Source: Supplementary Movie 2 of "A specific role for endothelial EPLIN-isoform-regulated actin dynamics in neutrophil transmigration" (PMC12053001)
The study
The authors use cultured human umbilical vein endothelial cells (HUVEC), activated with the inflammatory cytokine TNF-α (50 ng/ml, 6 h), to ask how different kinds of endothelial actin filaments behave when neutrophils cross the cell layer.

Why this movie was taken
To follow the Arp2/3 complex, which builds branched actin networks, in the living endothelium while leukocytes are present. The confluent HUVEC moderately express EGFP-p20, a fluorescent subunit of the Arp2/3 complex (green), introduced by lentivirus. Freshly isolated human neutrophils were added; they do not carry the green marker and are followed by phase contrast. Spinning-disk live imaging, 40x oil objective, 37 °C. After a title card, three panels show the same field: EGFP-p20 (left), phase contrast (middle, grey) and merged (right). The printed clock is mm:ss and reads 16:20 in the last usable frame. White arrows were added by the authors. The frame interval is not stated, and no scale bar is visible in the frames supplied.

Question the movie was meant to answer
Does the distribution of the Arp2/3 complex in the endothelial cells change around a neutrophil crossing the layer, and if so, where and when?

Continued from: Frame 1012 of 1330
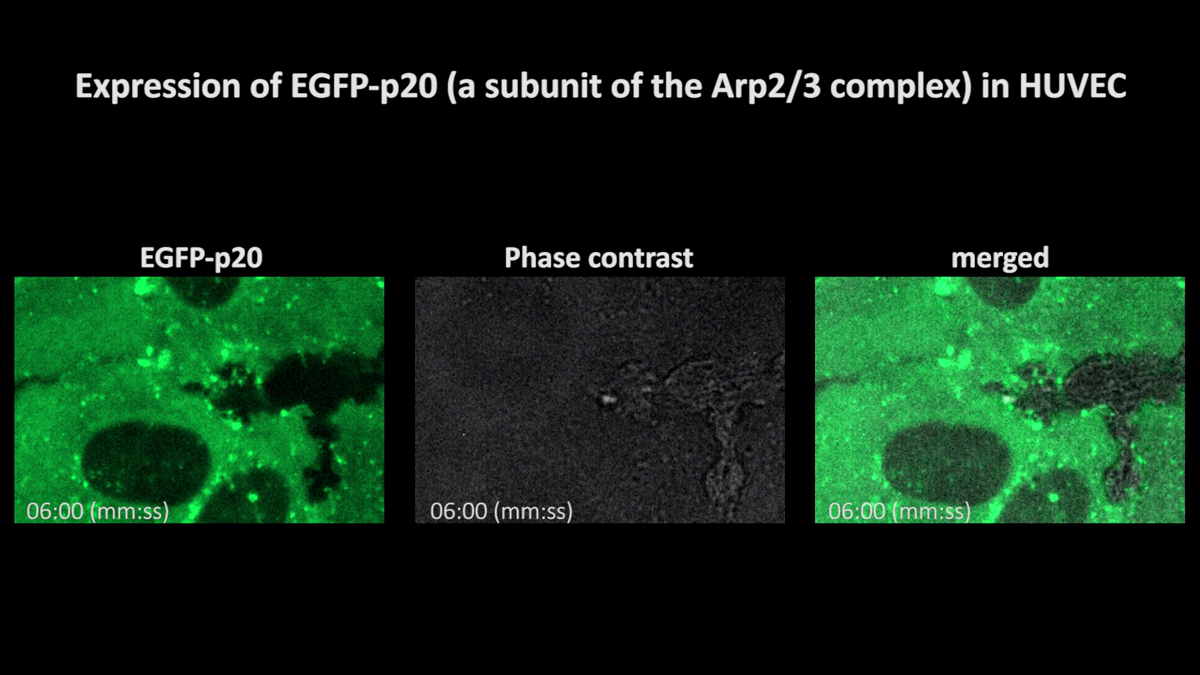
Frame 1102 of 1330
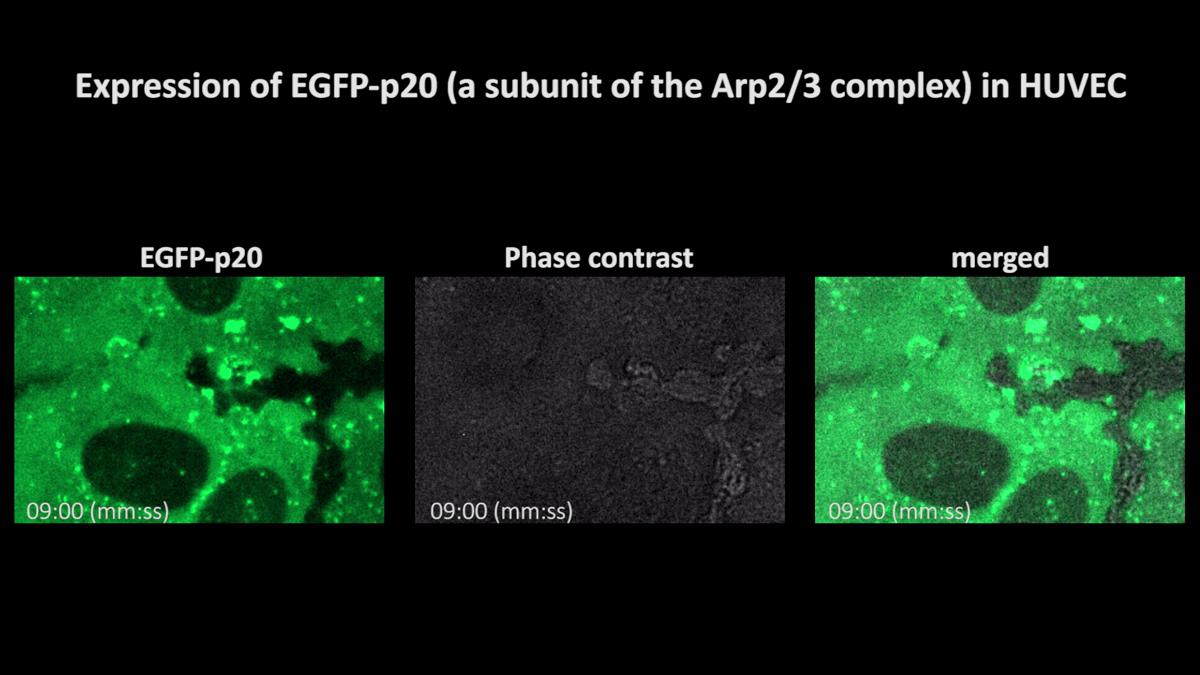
The endothelium keeps firing short Arp2/3 bursts over ground already regained, while the neutrophil stays beneath it. Strands of EGFP-p20 by the former slit at 07:00 become a ring-like plaque at 07:20, fragment by 08:20 and leave a small loop at 09:00. Beside them a short dark slit opens in the upper sheet, then shrinks to a spot. This suits lamellipodia re-covering a weak contact, perhaps where three cells meet, though an endothelial ruffle could look similar.

The neutrophil's rear has not left: its bright tip fades and a low-contrast lobe spreads there by 09:00. Between this lobe and the narrowed body, EGFP-p20 clumps gather as endothelium pushes in, so closure is advancing around a lingering cell. The lower arm now runs to the field's edge between endothelial areas of different brightness, so it probably follows a second border rather than simply burrowing under one neighbour.

Bursts at 08:00 near the upper nucleus and on the lower neighbour show that not every burst marks closure behind the neutrophil.

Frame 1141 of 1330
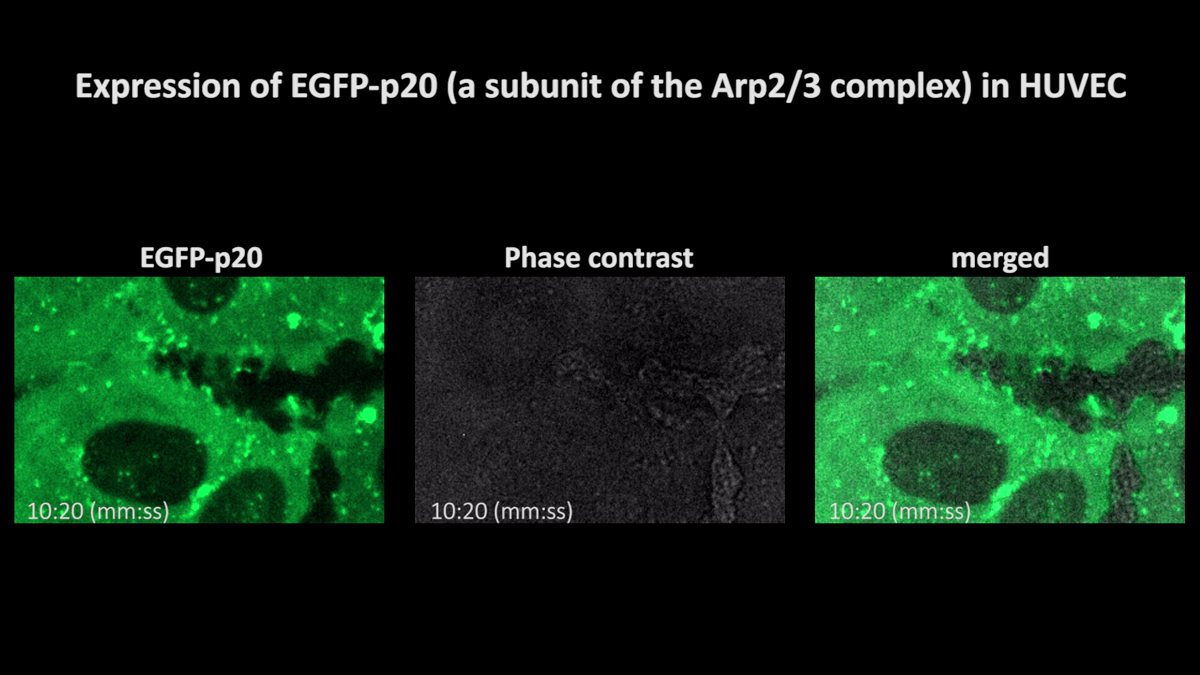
The endothelium fires another brief Arp2/3 burst beside the neutrophil, then loses ground as the footprint widens again. An EGFP-p20 streak between the two lower nuclei and the footprint at 09:20 becomes a dense plaque by 09:40, shrinks by 10:00 and is gone by 10:20. It extends from the strip between those nuclei, so it probably marks a lamellipodium at the border between two lower cells, though compressed cytoplasm could also brighten the strip.

The endothelial wedge separating the neutrophil's rear from its body also thins, and by 10:20 they form one scalloped footprint bulging toward the lower cells. Clumps persist near the rear tip and a strand crosses the bulge, so closure is again reversible. Meanwhile, endothelium closes over the lower arm's base, leaving only a thin neck in phase.

A diffuse phase shadow at the field's edge at 10:00 lies over the footprint by 10:20, perhaps a second neutrophil above the sheet. Whether it contributes to the reopening is unclear.

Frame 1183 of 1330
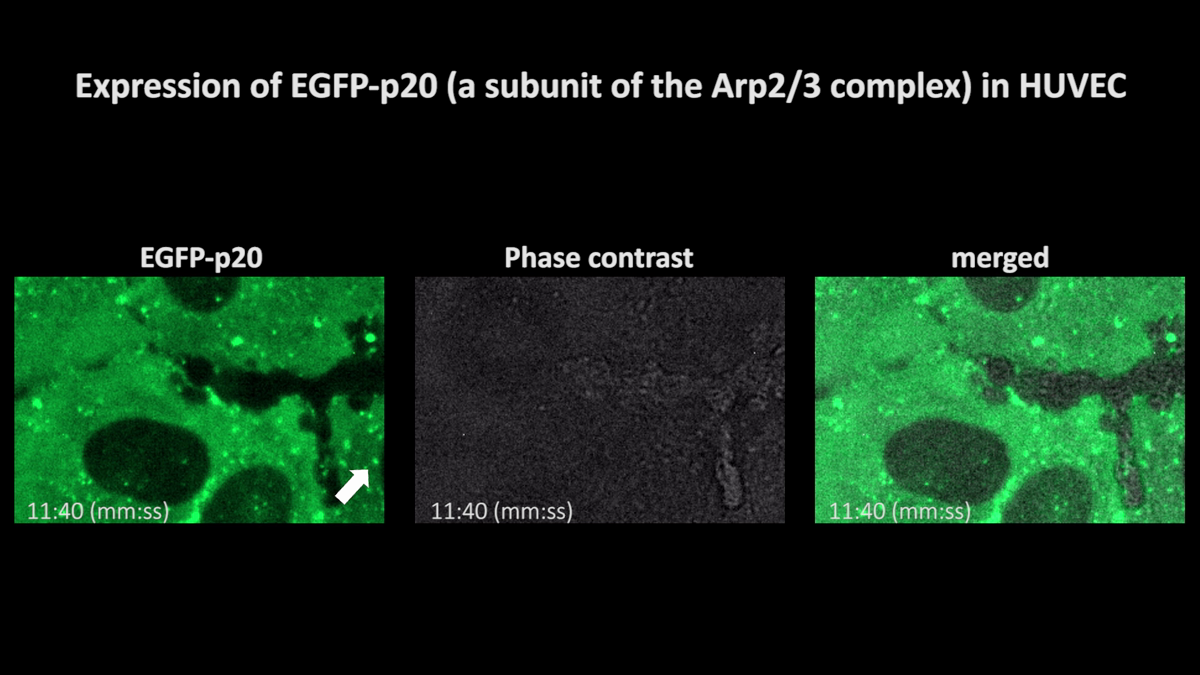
The endothelium regains the reopened ground as the neutrophil pulls in its rear and lower arm, and Arp2/3 again collects where cytoplasm advances. From 10:40 the lower cell pushes a tongue into the bulge behind a ragged EGFP-p20 fringe; this condenses into a compact plaque by 11:20 and is mostly spent by 11:40, leaving a narrow, smoother footprint. The rear shortens to a rounded lobe with EGFP-p20 strands at its neck, supporting lamellipodia that follow released space, though pinched cytoplasm could also brighten there.

The lower arm's closed base reopens by 11:00, so that seal was temporary. The arm then thins, and by 11:40 its blunt phase-visible tip has drawn back from the field's edge, with puncta but no large plaque along its sides. Near the authors' arrow I see no clear new enrichment yet.

At the opposite side, a new EGFP-p20-poor lobe opens in the upper cell by 11:40 where a bright patch had been, probably fresh neutrophil spreading, again without an Arp2/3 rim.

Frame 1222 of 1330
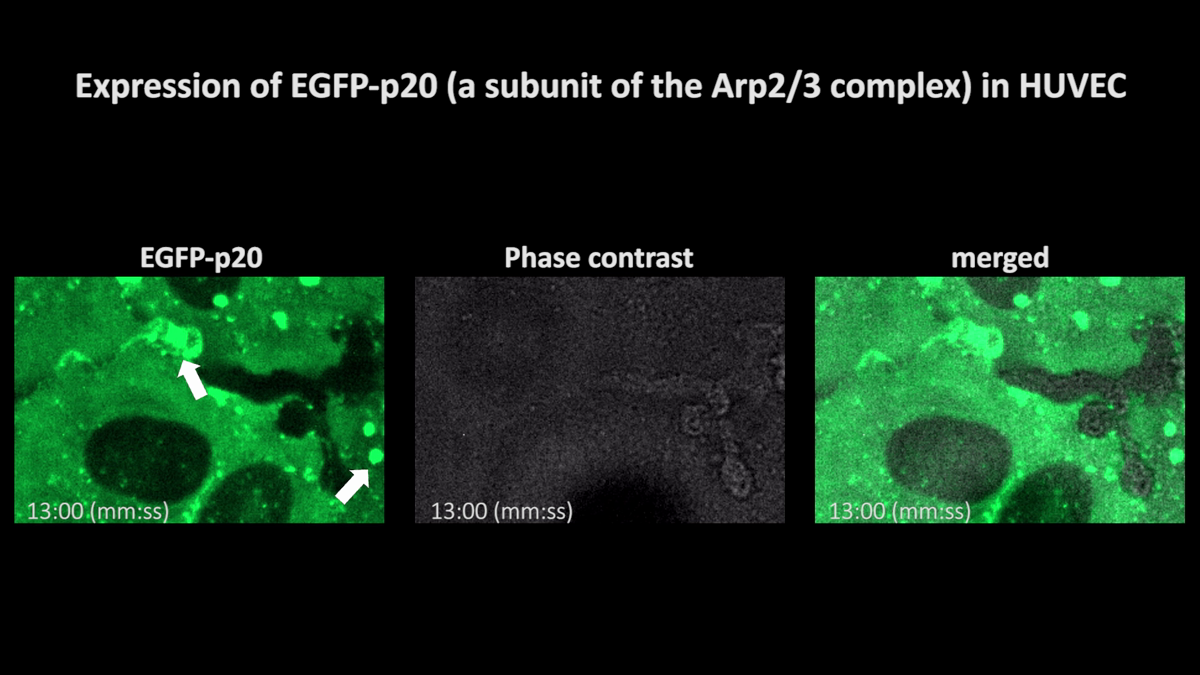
The neutrophil starts to draw in its rear, and the endothelium launches another large Arp2/3 burst beside it. The knobbed rear still present at 12:00 has smoothed to a pointed tip by 12:20, with cytoplasm and a loose EGFP-p20 cluster alongside. The cluster thickens by 12:40 and by 13:00 is a dense plaque with a looped front, spreading from the border over the upper cell's area. In those 60 s the tip recedes by only about an eighth of the large lower nucleus's length, so the plaque grows while most of the rear is still in place and spreads away from it. That suits a lamellipodium overlapping a neighbour, perhaps set off by a small local loss of contact, but it doesn't show that full release of the rear was the trigger; ruffling could look similar. A smaller arc also forms farther along the vacated border.

The neutrophil body narrows, while its upper lobe and a round side lobe of the lower arm grow by 13:00, still without an Arp2/3 rim.

Beside that arm, and in the upper cell, compact EGFP-p20 spots brighten by 12:20 and persist, including one the authors arrow. Their roundness and stability suggest actin-coated vesicles or podosome-like structures rather than closing lamellipodia, but their identity is uncertain.

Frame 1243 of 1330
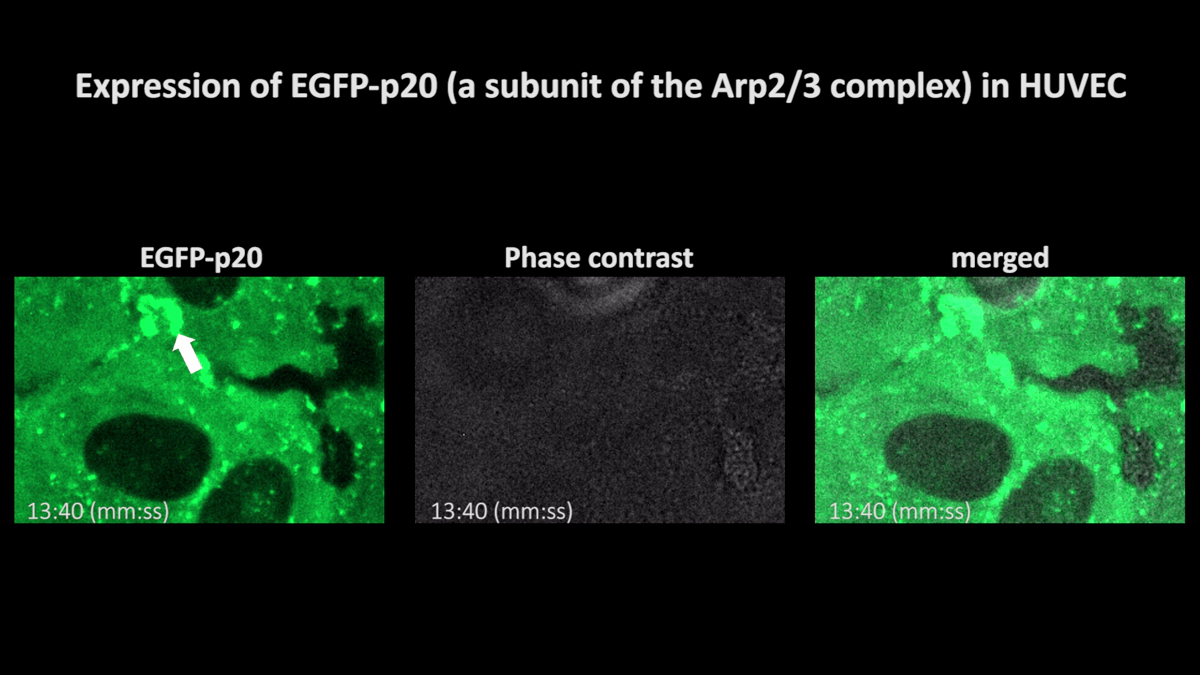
The endothelium sends its Arp2/3 burst farther over the upper cell and starts another where the neutrophil's rear has just withdrawn. The looped plaque breaks into clumps by 13:20 and, by 13:40, has become a compact plaque nearer the upper nucleus, while the smaller arc is gone. This shift suits a lamellipodium advancing over its neighbour, though dorsal ruffling is possible. As the neutrophil's body thins and its tip draws back, a second EGFP-p20 patch appears by 13:40 on the ground that tip occupied at 13:00, again linking recruitment to released space.

The neutrophil also pulls in its round side lobe by 13:20. By 13:40 endothelium has closed over the lower arm's neck, leaving an apparently isolated lobe, perhaps still joined by a thin tether.

The round spots beside that arm are gone by 13:20, so they were less stable than I suggested. The large phase-dark body crossing near the upper nucleus is out of focus, probably another cell above the sheet, and unlikely to explain bursts already under way.

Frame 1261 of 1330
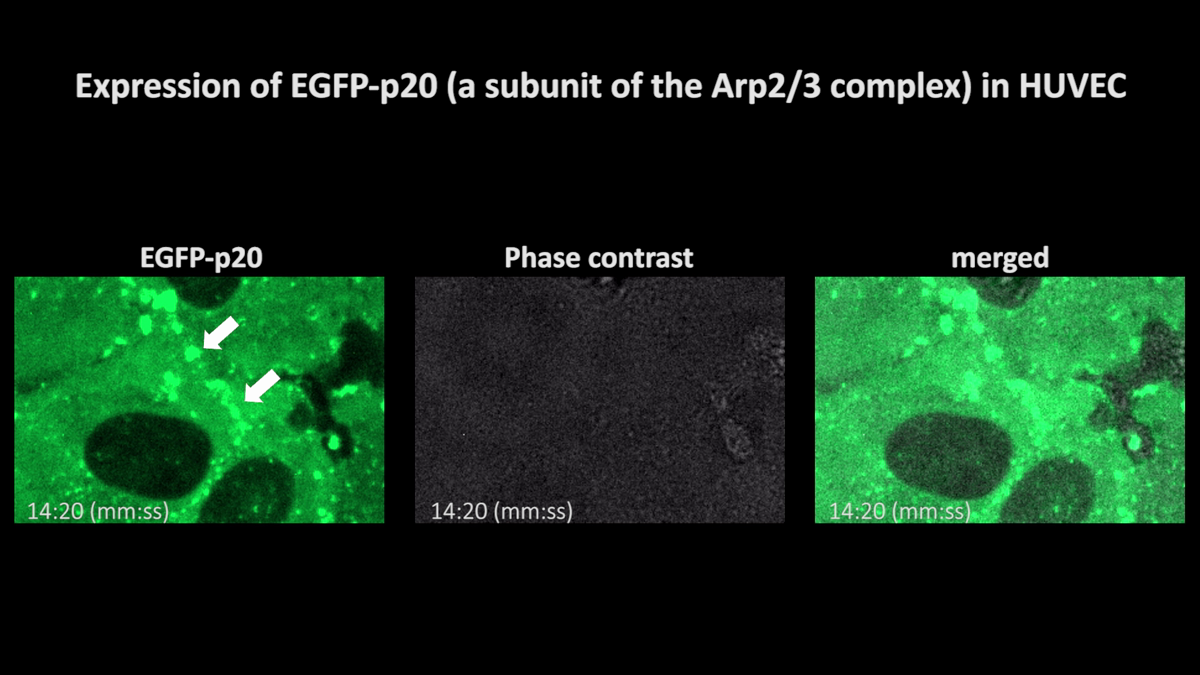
The neutrophil withdraws its body from the old border, and the endothelium refills the track it leaves, with fresh Arp2/3 patches behind it. Between 13:40 and 14:20 about 70% of the footprint along that border is refilled, and the lower arm thins too, so the remaining cell lies mostly in its upper lobe. By 14:00 the arm's neck has reopened, so the apparently isolated lobe was still attached or has reconnected. Endothelium now begins to separate this arm from the upper lobe, and by 14:20 an EGFP-p20 patch lies between them.

The patch at the former tip breaks into puncta by 14:00. By 14:20 a beaded band, arrowed, runs from the vacated ground toward the strip between the lower nuclei, again suiting successive lamellipodia that follow released space. The older plaque shrinks against the upper nucleus, with clumps left behind, so its turnover continues.

A compact EGFP-p20 spot brightens inside the arm's footprint. It must be endothelial, perhaps cytoplasm pushed into or over the neutrophil or a fragment it has taken up. It is the first strong exception to the footprint's lack of Arp2/3, but it forms no rim.

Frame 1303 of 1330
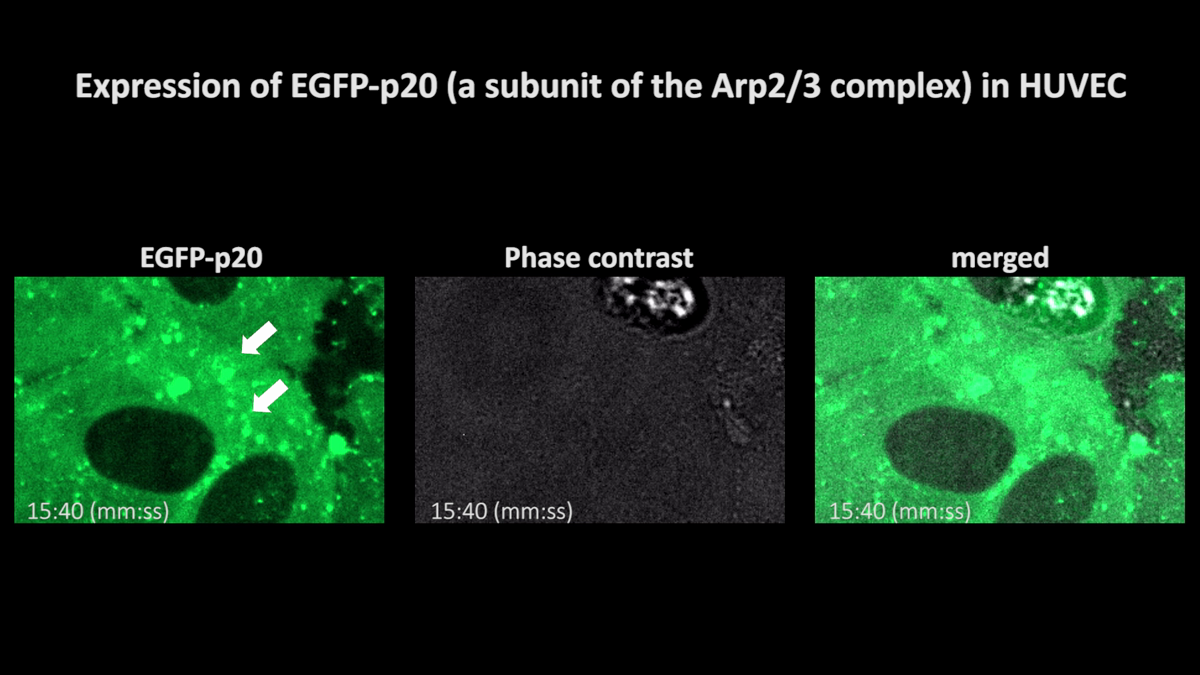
The endothelium again concentrates Arp2/3 on ground the neutrophil left earlier. Between 14:40 and 15:00 two EGFP-p20 plaques grow between the upper and lower nuclei. The one nearer the neutrophil breaks up by 15:20, while the other lasts longer and shrinks to a compact spot by 15:40. Such short, unsynchronised bursts suit repeated lamellipodia reworking a repaired border, though ruffling remains possible.

The neutrophil reverses the separation I described: its arm and upper lobe form one broad footprint by 14:40. Its upper lobe then spreads to nearly twice its 14:20 area by 15:40 while the arm shrinks by about two fifths, so the cell is probably shifting into that lobe. A short extension reaches back toward the old border by 15:20 and has partly withdrawn by 15:40, when endothelium fills in with only small clumps. The spot in the arm stays fixed as the footprint narrows around it, so it is more likely endothelial cytoplasm or actin than a fragment carried by the neutrophil.

A tall, phase-bright cell, probably a second neutrophil on the apical surface, reaches the upper nucleus by 15:20. Nearby clumps fade by 15:40 and no Arp2/3 ring forms, so apical contact again appears insufficient.

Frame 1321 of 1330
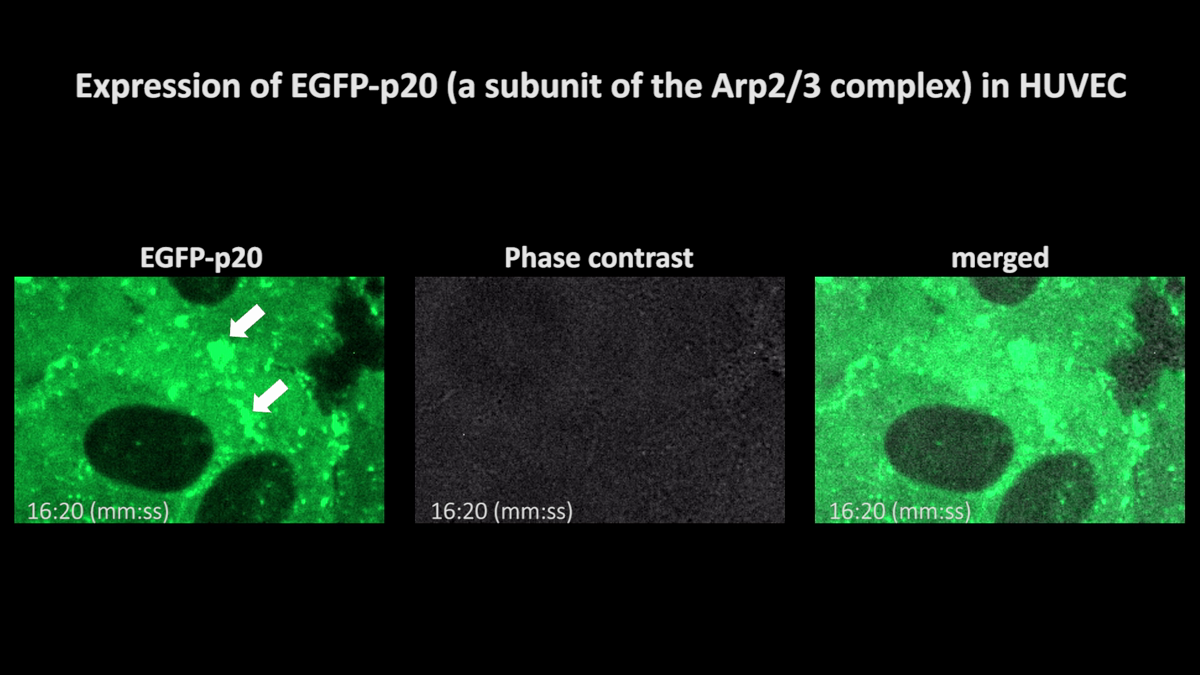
The endothelium ends the record still reworking the repaired borders, with Arp2/3 concentrating on ground the neutrophil has left. The authors' two arrowed EGFP-p20 patches, scattered clumps at 15:40, condense by 16:20 into a dense plaque and an elongated patch reaching toward the strip between the lower nuclei, while the older compact spot fades. A beaded EGFP-p20 band also brightens along the first vacated slit, far from the neutrophil, so ongoing junctional remodelling probably contributes too.

The neutrophil narrows its footprint but remains beneath the sheet. The fixed spot beside it loosens into a ragged band along the lower arm's track, supporting endothelial actin. The second neutrophil shrinks to a small ring by 16:00 and is gone by 16:20 without leaving a footprint, so it probably moved out of view or detached.

Overall, Arp2/3 plaques wind down before opening, only small separate foci line the opening's margin, and large patches gather repeatedly during refilling, with no continuous pore rim seen. That suits lamellipodial resealing, though ruffling and VE-cadherin recovery remain unresolved.

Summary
TNF-α-activated endothelium let a neutrophil through at what is probably a cell border, then repeatedly rebuilt the vacated ground. At 00:00 Arp2/3-rich patches, probably small lamellipodia overlapping the border, marked the site while the neutrophil sat round and phase-bright elsewhere. As it crawled toward them the patches wound down; one was largely spent by 01:00, before any gap. During 01:40 an EGFP-p20-poor gap opened beside and partly under the neutrophil, with small EGFP-p20 foci along its margin. By 02:20 the neutrophil had flattened, most likely beneath the sheet, so much of the dark area was its footprint.

From 02:40 an EGFP-p20 band brightened in the lower cell, and from 03:20 upper-cell cytoplasm advanced behind the neutrophil, led by dense patches that grew and broke up within tens of seconds. Branched actin probably pushed these advances. Closure was reversible: ground reopened around 05:40–06:00 and 10:20 as the lingering rear re-spread. Another large plaque grew by 13:00, when the rear had only begun to shorten; the old border was mostly vacated by 14:20. Bursts continued to 16:20, when the neutrophil still occupied one side of the field.

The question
Yes: the distribution changes in three steps. Border patches present at 00:00 (frame 196) decline before and around opening. Small, separate foci then line the opening's margin (frame 766) and persist during passage (frame 784), without a continuous rim. Larger enrichment comes afterwards, in endothelium re-covering space behind the neutrophil, from 02:40–03:20 (frame 931), most strongly at 04:20–05:20, 09:40 and 13:00, and still at 16:20 (frame 1321). A companion movie does show a continuous ring of another actin-associated protein, EPLIN-α, around a crossing leukocyte, so the missing rim may distinguish Arp2/3 from other pore actin. This links large Arp2/3 bursts to resealing more than to neutrophil contact. However, some bursts occur elsewhere, some advances lack plaques, and a rim shorter than 20 s could be missed. One crossing, without a cytoplasmic reference, VE-cadherin marker or inhibition, cannot separate recruitment from thickness or prove need.

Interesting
First, Arp2/3 patches marked the future crossing region before the neutrophil arrived. In other TNF-α-treated HUVEC, Rac1- and Arp2/3-dependent junctional protrusions are preferred exit sites, and neutrophils pass beneath the protruding cell (PMC8437435). One event fits this but doesn't test it; many crossings could be mapped against earlier patches, with VE-cadherin labelled.

Second, large bursts arose beside ground being vacated, whereas spreading neutrophil lobes gained no rim. The 13:00 plaque grew before most of the rear withdrew and spread away from it, so full release is not a necessary trigger; a small local loss of tension or junctional contact might suffice. Tension and Rac1 sensors, or withdrawing a micropipette from a junction, could test it; an inert membrane marker would help exclude folding.

Third, the neutrophil stayed beneath the sheet for about 14 minutes, and regained ground reopened. Long stays beneath endothelium, up to about 20 minutes, are reported, and in culture neutrophils there deform strongly with little net displacement (PMC8167051). They might therefore keep repaired junctions unstable. Reopening is fairly clear, but a true leak isn't shown; z-stacks with a labelled neutrophil, VE-cadherin and a tracer would distinguish displaced cytoplasm from an open junction.

